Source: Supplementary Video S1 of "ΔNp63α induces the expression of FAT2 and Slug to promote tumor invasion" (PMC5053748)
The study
The authors use siRNA knockdown in human breast cancer cells to ask how the transcription factor ΔNp63α, the atypical cadherin FAT2 and the transcription factor Slug affect cell migration, cell-cell contacts and invasion.

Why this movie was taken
To follow live cells in spheroids in 3D organotypic culture. MCFDCIS cells (basal-like breast cancer model) stably express LifeAct:GFP (green, F-actin) and H2B:mCherry (red, nuclei). They were transfected with siRNA for 48 h, then embedded in extracellular matrix (Matrigel plus collagen I) and imaged 72 h later by confocal microscopy. Four panels, left to right, labelled: si-Control (non-targeting), si-p63, si-FAT2, si-Slug. White arrows follow representative cells. Frames 15 min apart for 7 h according to the supplement (the figure legend says 6 h); no clock is printed. Scale bars 50 µm, taken from the matching figure.

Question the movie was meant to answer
How do the spheroid outline, the F-actin at its surface and the positions of the cells change over time in each condition, and does this differ between conditions?

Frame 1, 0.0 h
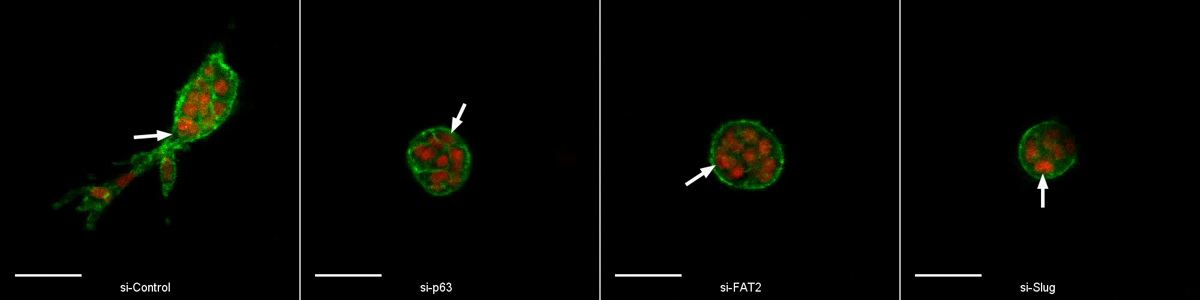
MCFDCIS cells grow in Matrigel and collagen I as small clusters, held together by cell-cell junctions and bounded by a contractile actin cortex against the matrix. To invade, a basal-like cell must push actin-rich protrusions into the matrix, grip it, and pull itself and often its neighbours outward. ΔNp63α and Slug are transcription factors linked in other work to basal identity and motility, and FAT2 is an atypical cadherin that supports migration in other epithelia. The experiment asks whether losing any one of them stops cells from leaving the cluster.

Three days after embedding, the control spheroid is already invading. Its body is stretched toward a narrow neck, from which a strand of cells extends. LifeAct marks branched, actin-rich protrusions at the strand's tip, and H2B shows elongated nuclei along it, probably moulded by traction and confinement. A second spindle-shaped cell extends from the same neck, so the cells seem to leave collectively through one exit.

The p63, FAT2 and Slug knockdown spheroids are compact and round, with nuclei enclosed by a nearly continuous F-actin rim and no invading strands in this plane. The difference therefore predates filming; the movie can test whether their cells still move inside that smooth boundary.

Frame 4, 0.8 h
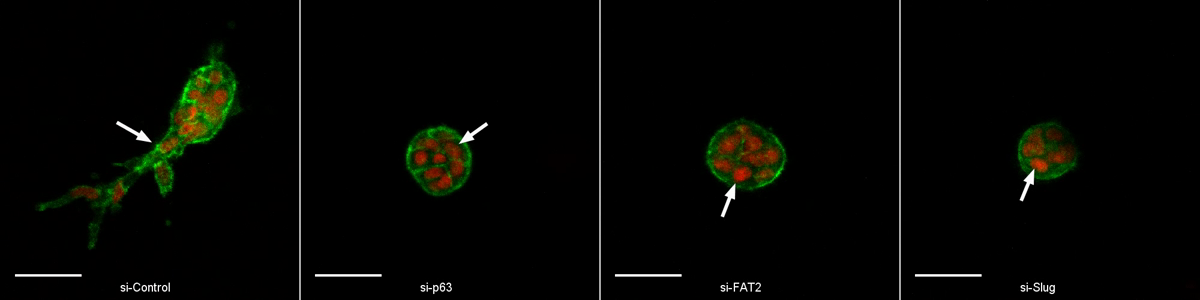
The control spheroid is feeding another cell into its invading strand while the front keeps advancing. The marked nucleus leaves the body and enters the neck, moving roughly 20 µm. At the far end, the two actin-rich branches lengthen, mostly in the first half hour, and the strand's two nuclei move forward, the leading one into one branch and the other toward the second. Cells probably pull on the matrix at the tip while followers use the opened path, staying coupled to those ahead.

The FAT2-knockdown cells are not immobile: the marked nucleus travels about as far, but along the inside of the rim, and several neighbours shift in the same sense. This suggests coordinated circulation, although nuclei also pass in and out of the plane. Marked cells in the p63 and Slug knockdowns move less, also along the edge. All three outlines stay closed and unbranched, so what is missing is probably the breach into matrix rather than motility itself.

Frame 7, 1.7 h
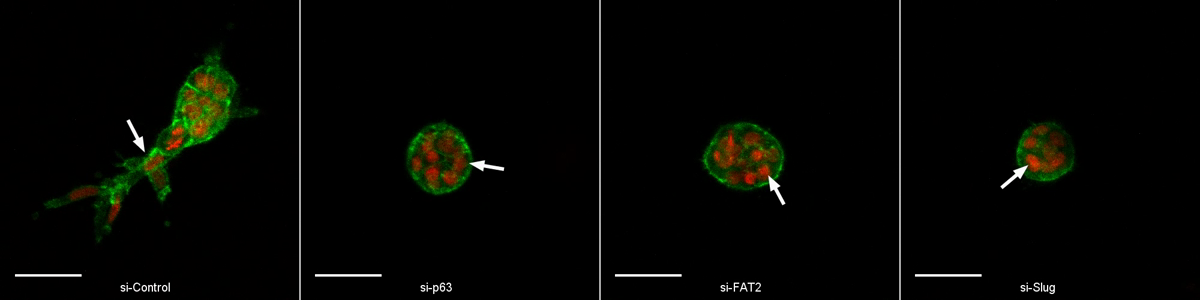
The control spheroid is now recruiting followers faster than it gains ground. The marked nucleus moves about 15 µm farther along the neck, and a second cell sits behind it at the neck's mouth. By 1.7 h that cell's H2B has gathered into coarse, bright clumps, so it is probably condensing its chromosomes for mitosis just as it enters the exit. At the front, one lead nucleus slides deeper into its branch while both branch tips stall and shorten slightly by 1.7 h, so the cells are probably drawing their bodies up behind protrusions already made. The spheroid body also extends a thin F-actin protrusion from its opposite flank, a possible second exit.

The FAT2-knockdown spheroid contains a dividing cell: a bright chromatin plate appears at 1.4 h, followed by two compact chromatin bodies roughly 15 µm apart, probably anaphase. Its marked nucleus drifts slowly, then the arrow jumps beside a similarly bright nucleus, so that last step may reflect uncertain tracking. In the p63 knockdown, the marked cell travels about 15 µm along the edge. The marked Slug-knockdown cell moves only about 6 µm, but the nuclei around it turn by some 25° in the same sense, so the cluster is rotating as a unit. All three rims stay closed, so movement and division continue without breaching them.

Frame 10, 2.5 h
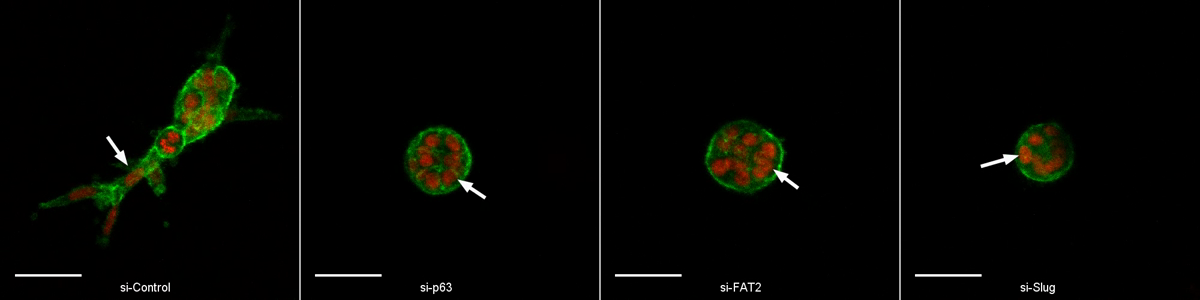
The control spheroid's neck cell is rounding up in mitosis, which turns a moving link in the strand into a rounded, stationary one. Between 1.7 and 2.2 h it goes from oval to nearly spherical and its LifeAct-marked cortex sharpens around the condensed H2B clumps, as expected of a stiffening actomyosin cortex; early apoptosis is less likely but not excluded. It stays joined to both neighbours, so cohesion survives rounding.

Ahead of it, the marked cell advances about 15 µm, then nearly stops after 2.2 h. One lead nucleus moves on while the other stays put, with its branch tip withdrawing and re-extending. The opposite-flank protrusion lengthens about 15 µm with a faint nucleus at its base, supporting a second exit, and a thin protrusion also extends from the far pole.

The marked p63- and Slug-knockdown cells move roughly 15 and 10 µm along their edges, and the FAT2 one less. The Slug-knockdown nuclei again turn together, by about 30°, and the FAT2-knockdown outer nuclei mostly keep circulating even though the marked one slows. All three rims remain closed.

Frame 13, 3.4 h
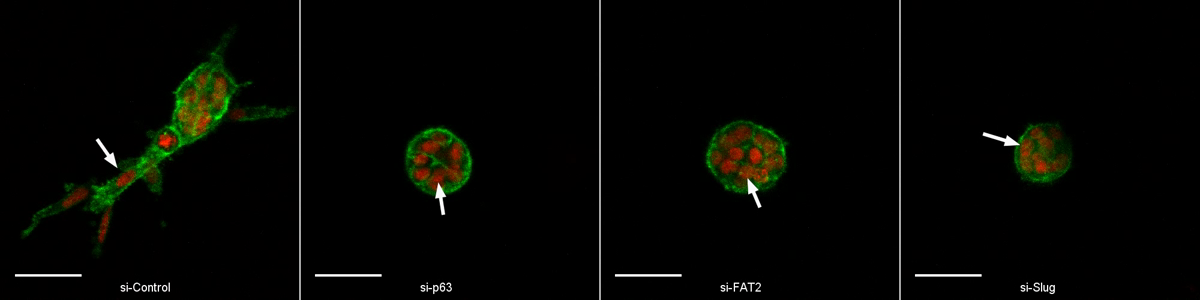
The control spheroid is pushing its front forward again, even though a link in its strand is still in mitosis. The rounded neck cell's H2B clumps draw into one compact, star-shaped mass by 3.1 h, which supports mitosis with chromosomes gathering at prometaphase or metaphase, though no separation is seen. Ahead of it, one lead branch dips slightly, then grows and bends about 25 µm from 2.8 h, while its nucleus advances only about 6 µm: protrusion precedes body movement. The other branch lengthens less, and the marked cell creeps about 8 µm. On the opposite flank, the protrusion gains about 10 µm and its basal nucleus becomes distinct and shifts into it, strengthening the case for a second exit.

The FAT2-knockdown circulation falters. The marker reverses, going about 20 µm back through the cluster's interior the way it came, while the other nuclei rearrange without a clear common turn; because the arrow also moves away from the rim, it may have passed to another cell. The marked p63- and Slug-knockdown cells travel roughly 14 and 8 µm in their original sense, the latter with its neighbours. Rims remain closed apart from minute projections, so internal motility still does not become invasion.

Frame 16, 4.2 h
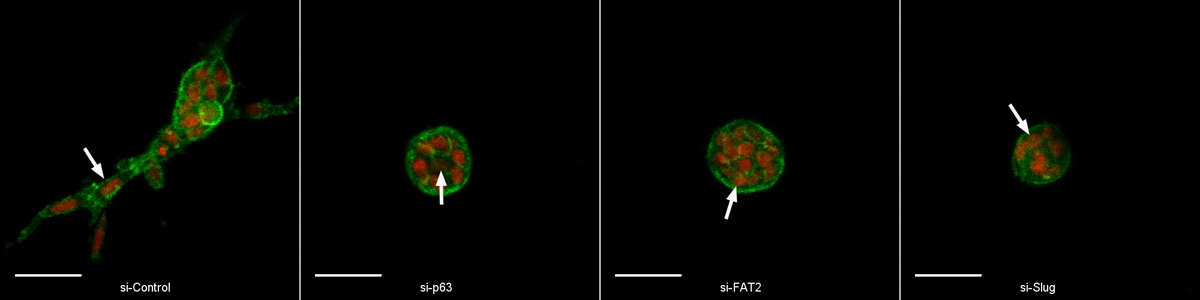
The control spheroid completes chromosome separation inside its invading strand without breaking the chain. By 3.6 h the neck cell's compact H2B mass has become two bodies about 12 µm apart and its round cortex has relaxed, which fits anaphase followed by cytokinesis and makes the earlier apoptosis alternative unlikely. One body stays compact to 4.2 h while the nucleus beside it, probably its sister, looks broader and dimmer, through decondensation or a shift out of plane. A second cell, in the body, rounds up within a smooth F-actin ring by 4.2 h. Its H2B is still diffuse, so mitotic entry is only probable.

Migration continues meanwhile. The marked cell and one lead nucleus each advance 10-13 µm, the latter stalling after 3.9 h, as if catching up with its earlier protrusion. The opposite-flank nucleus moves about 13 µm outward, confirming a second exit.

Marked knockdown cells shift about 10 µm. The p63 one moves inward and fades, perhaps leaving the plane. All three rims remain closed.

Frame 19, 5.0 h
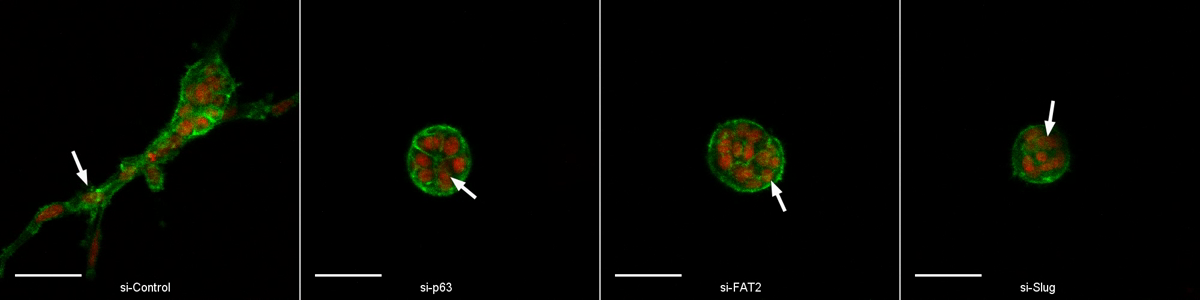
The control spheroid keeps dividing and invading at once. The rounded cell in its body was indeed entering mitosis: its H2B condenses into a plate at 4.5 h and appears as two parallel bars about 14 µm apart at 4.8 h, as in anaphase, while its smooth cortical ring disappears. One lead branch resumes extension and leaves the field by 4.8 h. Behind it, the lead nucleus and marked cell advance about 11 and 15 µm, mostly after 4.8 h, again suggesting that protrusion precedes body movement. At the second exit, the nucleus moves about 20 µm outward.

The marked FAT2-knockdown cell resumes its first direction and travels about 25 µm along the inner rim, while nuclei on the far side appear to shift oppositely, supporting circulation. The outline develops a notch between bulging neighbours, probably reflecting local rearrangement, but no strand emerges. In the Slug knockdown, the marked cell moves about 14 µm as the whole set of nuclei turns some 45-50° with it, the fastest rotation so far. The marked p63-knockdown cell moves roughly 10 µm, and F-actin at radial cell-cell contacts becomes clearer, perhaps through a plane change.

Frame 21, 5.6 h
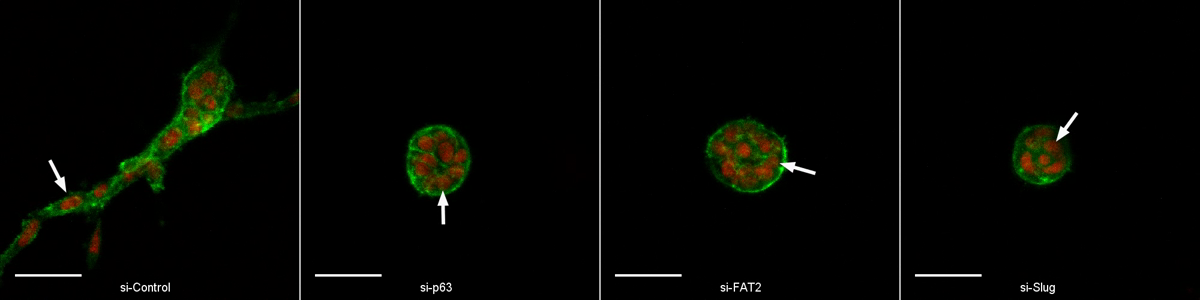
The control spheroid's invading strand moves forward as a file, with leader and followers advancing in the same interval. The lead nucleus travels about 20 µm, mostly after 5.3 h, behind the branch that had already extended; the marked nucleus follows by about 16 µm, and two nuclei behind it advance some 20-25 µm. The rear one is the compact chromatin body left by the neck division, which can be followed from frame to frame and dims by 5.6 h as if decondensing, so at least one daughter has probably resumed migration within two hours. The other's lineage is uncertain. The side branch does not share this advance: its tip shortens by about 8 µm and its nucleus slips back toward the strand, shortening and widening from about 4.5 to 6.5 µm, so it has probably lost its forward grip. Its thin tether to the strand, still visible at 5.3 h, is gone by 5.6 h, through detachment or a plane change. At the second exit, the leading nucleus moves about 12 µm outward and starts to leave the field.

The FAT2-knockdown spheroid smooths out its notch, so that was a transient deformation. Its marked nucleus moves about 15 µm along the rim, while nuclei on the far side move oppositely, further supporting circulation. The marked Slug-knockdown cell edges about 9 µm around its rim and its neighbours turn with it, by about 20°; the p63 one returns toward the edge. None invades.

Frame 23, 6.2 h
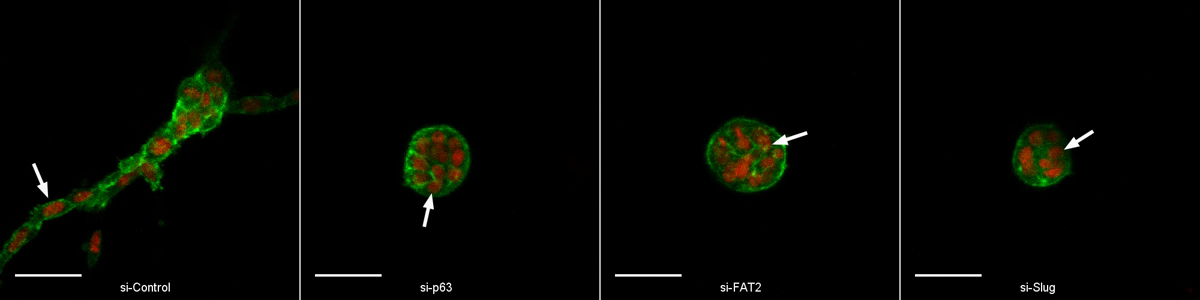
The FAT2-knockdown spheroid divides again without opening its boundary. A bar of condensed H2B chromatin near the rim at 5.9 h resolves by 6.2 h into two parallel bars about 14 µm apart, centred on its earlier position, as expected of metaphase then anaphase. The division axis runs roughly along the rim, so both daughters could stay in the outer layer. The marked cell meanwhile travels about 18 µm around the inside.

The control strand keeps advancing as a file: the marked nucleus and its follower each move about 14 µm, the leader about 9 µm. A second nucleus moves about 12 µm outward through the opposite exit, making that a collective route too. The side-branch cell stays put while its LifeAct-marked processes shorten and dim, so it has probably been left behind, though a plane change could contribute. Its H2B gathers into coarse, bright clumps in the now shorter, wider nucleus, which could reflect lost stretch, early mitosis or damage.

The p63-knockdown spheroid gains F-actin along one flank, where the rim brightens by well over half and bulges slightly; cells may be contracting there, or the plane may have shifted. The marked p63- and Slug-knockdown cells move only about 8 µm, the latter turning with its neighbours. Neither spheroid forms a strand.

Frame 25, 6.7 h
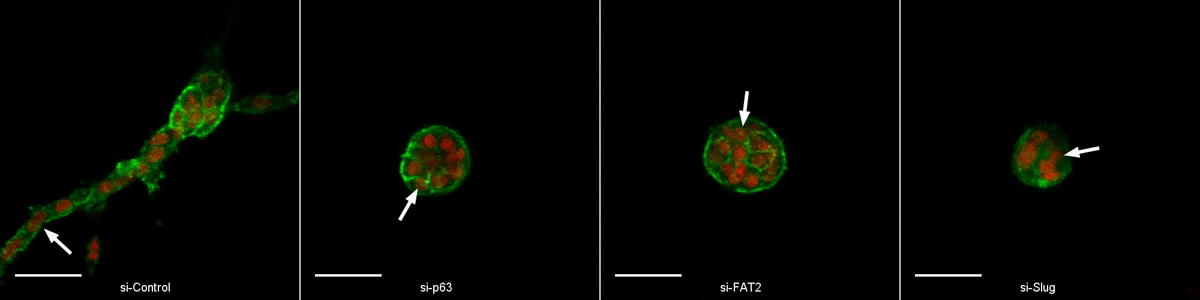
The control spheroid keeps moving cells along one shared track, and the marked follower now turns where the leader turned. Its nucleus advances about 16 µm to the kink in the strand and reorients from the rear segment to the steeper front one, so its shape and heading probably follow the channel and neighbouring cells. The cell behind matches it, at about 15 µm. Farther back, a nucleus stretches out at 6.4 h and then moves on about 14 µm from its starting point, while a second nucleus comes into view in the neck, suggesting continued recruitment from the body. The leader gains about 8 µm, so the gap behind it narrows. The second exit advances only about 6 µm, and the isolated side-branch cell stays put with its chromatin still clumped.

In the body, a nucleus narrows into a bar about 8-9 µm long at 6.4 h, probably a metaphase plate seen edge-on and a third division, but it is not recognisable at 6.7 h.

The marked FAT2-knockdown cell travels about 17 µm around its rim; the anaphase bars are no longer recognisable, consistent with mitotic exit. The marked p63-knockdown cell moves about 10 µm and the Slug one barely 5 µm, still turning with its neighbours. None of the three knockdown spheroids has formed an invading strand, even though their cells have moved and, in the FAT2 knockdown, divided.

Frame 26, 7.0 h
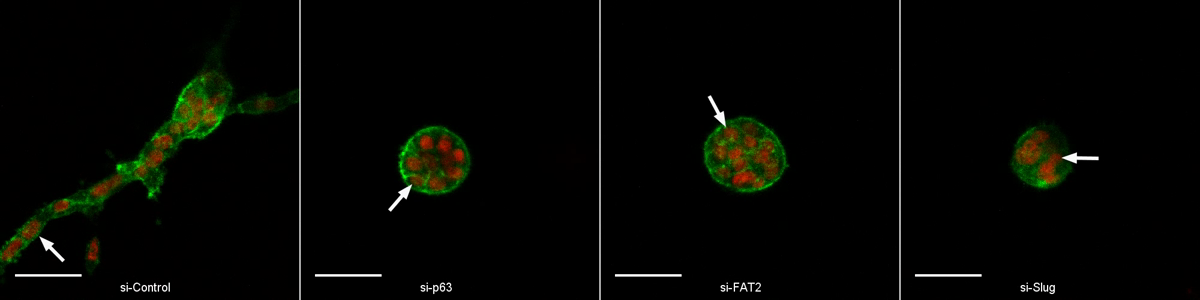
The control strand ends the movie moving unevenly rather than in step. The marked nucleus, now past the kink, advances about 8 µm along the front segment and closes on the leader. The leader and the cell behind barely move, so the gap behind the marked cell widens. Each cell probably moves in its own cycle of protrusion, grip and pull, while the actin-lined strand keeps them connected. The second exit and isolated side-branch cell stay put.

The FAT2-knockdown spheroid continues to rearrange within its closed rim. Its marker shifts about 13 µm around the edge, though the nearest nucleus supports only some 7 µm, so cell identity is uncertain. Contacts between inner cells look less distinct, perhaps from a plane change. The marked p63- and Slug-knockdown cells shift only about 5 and 3 µm.

Across the movie, no knockdown spheroid opens an invasive route in this plane, although their cells stay motile. The Slug-knockdown nuclei have turned together through more than 200° in one sense, the FAT2-knockdown ones have circulated in bouts, and the p63-knockdown ones have moved along the edge with a weaker common turn. That points to failed matrix entry rather than general paralysis, but one spheroid per condition cannot identify the molecular step.

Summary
MCFDCIS spheroids form a cohesive cell cluster bounded by cortical F-actin. To invade, cells push actin-rich protrusions into the matrix, probably pull on it, and draw their bodies and followers after them.

The control was already doing this at 0 h and fed cells into its strand throughout. Its lead protrusion grew from 2.8 h and left the field by 4.8 h; the lead nucleus caught up mainly after that. The marked cell left the body, travelled down the strand and had closed on the leader by 7.0 h. A second exit began as a short protrusion at 0.8-1.1 h and carried nuclei outward by 4.2 and 6.2 h. Cells kept dividing, in the neck (separated by 3.6 h), in the body (anaphase at 4.8 h) and probably again in the body (a plate at 6.4 h).

The knockdown spheroids stayed round, but their cells moved. The marked Slug-knockdown cell went around about three-quarters of its rim, and the nuclei around it turned with it as a unit, through more than 200° in one sense. The marked p63-knockdown cell went about half way around, with a weaker common turn. The FAT2-knockdown nuclei circulated clearly until about 2.5 h, stalled while the marker ran backward, then resumed; that spheroid divided near 1.7 and 6.2 h.

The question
The movie answers the descriptive question clearly for these four spheroids, but the causal one only partly. The control outline elongates and branches, F-actin extends from its surface into protrusions and strands, and cells leave the body (compare 0.0, 2.5, 4.2 and 7.0 h). The knockdowns keep a rounded outline with F-actin mostly along the rim, apart from minute projections, a transient FAT2-knockdown notch near 5.0 h and a brighter, slightly bulging flank in the p63 knockdown from about 6 h; their marked cells move around or within the cluster.

The conditions therefore differ in matrix entry more than in movement. The difference existed before filming, and there is one spheroid per condition, apparently one plane and no shown knockdown level. Neither its cause nor its frequency can be judged. The movie has 26 distinct time points, which at the stated 15 min interval span about 6.25 h, close to the legend's 6 h, so the labelled times may run slightly long.

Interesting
First, the Slug-knockdown cluster rotates coherently. Motility may be redirected along the boundary when exit fails: a model in which confined cells align their polarity with their own velocity produces such rotation [PMC4686989]. Fat2 is required for rotation of the fly egg chamber [PMC11829772], so circulation after FAT2 knockdown is notable, though it comes in bouts and residual protein could explain it. Confidence is high for the Slug knockdown, moderate for FAT2 and low for p63 as a whole-cluster turn. Test: track all nuclei in 3D, with knockdown quantified and basement membrane labelled, and include control spheroids that have not yet invaded.

Second, a control cell rounds and divides inside the neck without breaking the strand, and one compact chromatin body from it can be followed down the strand by 5.6 h. Invasion may tolerate mitosis and gain followers from it. Confidence is high for the division, moderate for one daughter's later migration, low for the other's. Test: photoconvert the dividing cell, and compare strands with mitosis blocked.

Third, one lead cell's branch is left behind from about 5.6 h: its tip shortens, its nucleus slips back and widens, its tether to the strand disappears and its chromatin becomes clumped, while the other route takes the followers. Branches may compete for followers or traction. Confidence is moderate that its shape changed and low for the cause, because a plane change could mimic detachment and the clumping could be early mitosis or damage. Test: volumetric imaging with matrix-displacement mapping, and laser ablation of one leader.

